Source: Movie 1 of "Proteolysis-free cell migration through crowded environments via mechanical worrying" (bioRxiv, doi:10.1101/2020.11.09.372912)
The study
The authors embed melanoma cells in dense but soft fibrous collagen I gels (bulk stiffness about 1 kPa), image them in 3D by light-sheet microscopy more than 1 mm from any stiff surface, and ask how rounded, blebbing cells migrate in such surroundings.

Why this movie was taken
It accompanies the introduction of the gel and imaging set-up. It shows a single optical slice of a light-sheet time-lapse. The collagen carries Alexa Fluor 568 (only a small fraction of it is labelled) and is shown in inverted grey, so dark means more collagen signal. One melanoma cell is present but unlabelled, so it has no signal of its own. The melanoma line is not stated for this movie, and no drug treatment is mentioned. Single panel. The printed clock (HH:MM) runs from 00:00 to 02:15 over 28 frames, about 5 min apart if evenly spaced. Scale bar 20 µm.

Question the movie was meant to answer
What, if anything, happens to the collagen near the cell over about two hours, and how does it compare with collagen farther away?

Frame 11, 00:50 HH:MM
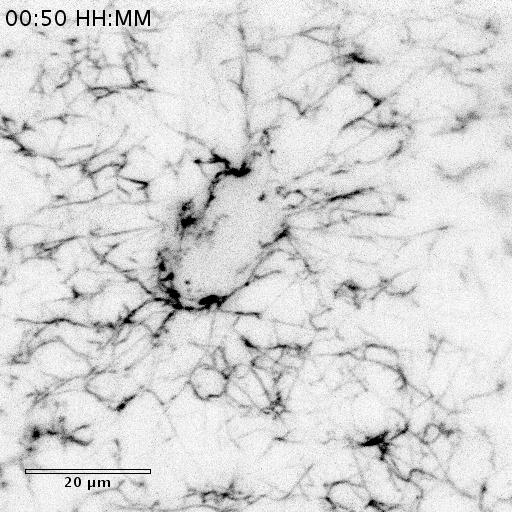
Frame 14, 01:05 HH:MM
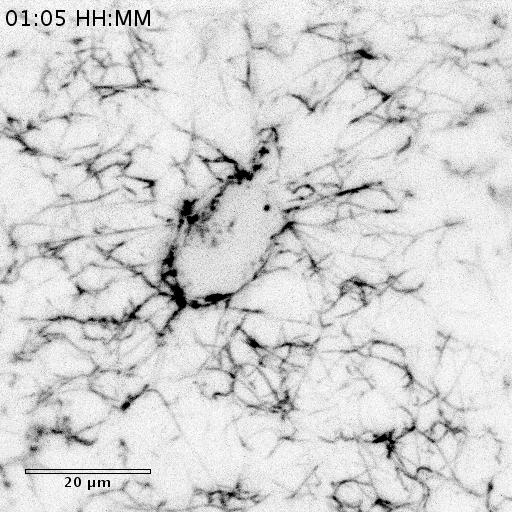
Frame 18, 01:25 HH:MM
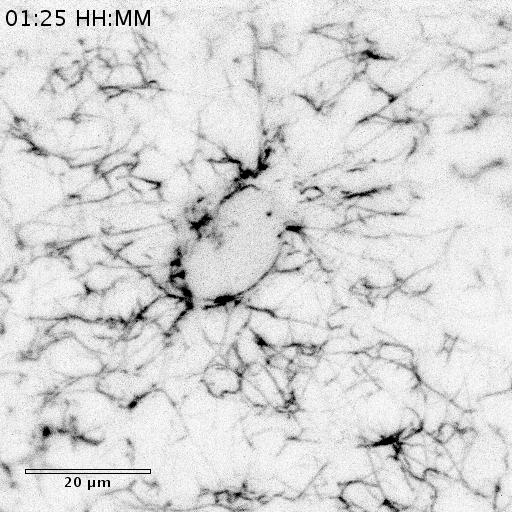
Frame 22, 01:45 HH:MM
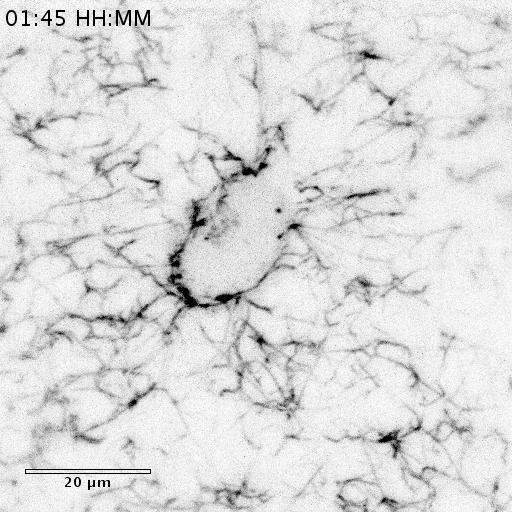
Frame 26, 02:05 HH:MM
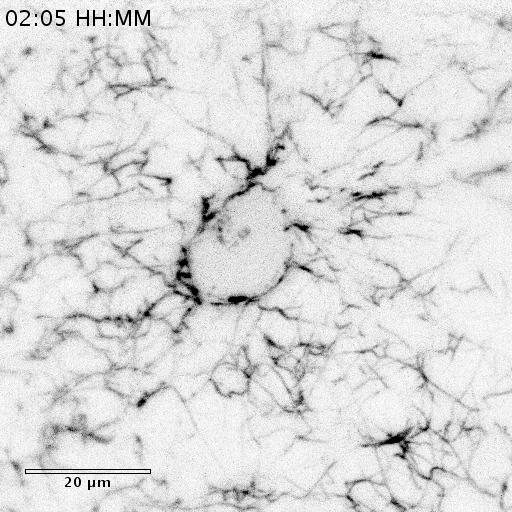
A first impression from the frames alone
One face of the cell repeatedly breaks collagen into granules that spread inward, while other coated faces do not. Seen: granules fan several micrometres into the pocket from the flank clump around frames 12-15 and again, most widely, in frames 20-24. The clump splits into puncta, lengthens and turns. The granules thin by frame 28. The equally dense spindle at the far end sheds no comparable cloud. Established: cells can pull or push fibrils loose from weakly bonded collagen, cut them with proteases and take up fragments. Inference: the cell may have a polarised site that works loose and ingests dense matrix, which could carve space in gels whose pores are smaller than the cell. Alternative: the granules are surface collagen on a tilted or indented cell face cut obliquely, made visible by depth changes.

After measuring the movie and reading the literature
Collagen granules cluster inside one cell flank
In one melanoma cell, small grains of collagen sit within the cell's outline beside a dense collagen clump for the whole two hours, which fits the collagen uptake the authors already report, but no grain was shown breaking off or moving inward, and the grains' one-sidedness may come from a shift of the imaged plane.

This is one cell in one optical slice. Whether its granules lie inside the membrane cannot be tested here, because there is no membrane marker or depth stack. The tests that could be run for breaking off and inward spread did not support them.

The cell body shows as a faint grey silhouette. Beside the dense collagen clump on its upper-left flank, within that silhouette, is a cloud of collagen-positive puncta. I corrected about 4 um of gel drift and compared this zone with boxes inside other coated faces. The cloud is real: puncta were found there in 28 of 28 frames. It covers 46% of the box in frames 1-10, 62% in 11-15, 53% in 16-19 and 70% in 20-24, ending at 43% in frame 28. The two episodes the first reader saw exist as modest changes in area, but the number of puncta does not rise with them. Focus and brightness do not explain the cloud.

Three corrections follow. The granules do not start at frame 11. Other faces were not always clean: in frames 1-10 the spindle held 8.8 spots per 100 um2 and the south-west wall 17.5, against 15.6 at the flank; only in frames 12-28 is the spindle empty, in 17 of 17 frames. And spreading is not shown: linked puncta drift inward 0.079 +/- 0.048 um per 5 min. The tracker recovers true synthetic drifts of 0.16-0.63 um per frame but fails above that, so a common steady flow in that range is unlikely while fast jumps remain possible. A slight outward-to-inward shift of the signal (rho 0.59) is the one measure that leans towards spread.

The asymmetry is itself uncertain. The other faces clear in the window, frames 7-14, where the distant gel pattern changes most, so a shift of plane may have removed their granules from view. An oblique cut through a blebbed or dented face could also produce the flank cloud.

The source paper reports the general finding in other cells: agitation of a collagen shell, 'breaking off fragments of the collagen and pulling them into the cell', an internal cloud (Fig. 2I), one moving fragment (Fig. 2K), and macropinocytosis by dextran and EIPA. Movie 3 shows puncta among blebs on one side in one more cell. Macropinocytosis of collagen by cancer cells is also known elsewhere. I judge the flank cloud an unremarked instance of the paper's own finding at about 50%, with surface collagen at about 40%. What would be new, uptake narrowing to one face, I put at 5%.

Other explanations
1) Extracellular collagen on a tilted, blebbed or indented face cut obliquely. FOR: kidney-shaped granule-free pocket with the cloud in its notch; far-field pattern changes fastest across f7-14, when other faces clear; collagen lies between blebs in paper Fig. 2C-D. AGAINST: cloud persists through f12-20, when the far field is steadier (4-frame r 0.87-0.93), and does not follow sharpness. About 40%; it is the leading account of the loss of granules at other faces, whatever the flank cloud is. 2) A stored juxtanuclear pool of collagen ingested earlier, beside the clump and not shed from it. FOR: near-constant range and no common inward flow; central pools in Fig. 1L-M and 2K. AGAINST: granules merge into the clump. A variant of the best explanation, perhaps a third to half of its weight. 3) Noise or thresholds: under 5%; the same detector gives 0 spots in 17 of 17 frames inside the spindle in f12-28. 4) Protease-cut debris: untested here; the paper reports tunnelling unaffected by inhibitors and internal collagen with them (Fig. 1K-N).

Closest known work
Nearest: the source preprint 10.1101/2020.11.09.372912 (opened): same gels and phenomenon, with membrane marker, dextran and EIPA; it differs in being other cells. Left as new: only a count of granules at four faces over time in one cell, with no new mechanism. PMC10791009 (opened, passages): EIPA-sensitive, PAK1-dependent uptake of collagen I and other matrix by breast cancer cells plated on matrix; no one-sided shedding in the passages read. PMC11637276 (opened, passages): alpha2beta1/p38/NHE1-dependent matrix macropinocytosis needed for invasive migration; no tearing of a shell in the passages read. PMC9033714 (search abstract only): uPARAP/Endo180 clathrin-dependent collagen uptake, a different route.

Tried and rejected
Noise-scaled threshold: its reference box was contaminated in f1-8 and gave a false rise of flank area from 32% to 62% at f11; replaced by a fixed threshold and cleaner box. Focus or brightness driving the flank cloud: no correlation. Clump loss feeding granules: no inverse relation. Near-to-far wave and common inward motion: not found; tracker then calibrated on synthetic spots, valid to about 0.6 um per 5 min only. A single dark dot on the opposite side of the cell was followed as a visible case in f5-28, showing the detector holds one spot, not that it is ingested. Patch correlation was uninformative because clean cytoplasm also correlated at 0.5-0.97. The 'cap' box was dropped because the cap arm enters it late.

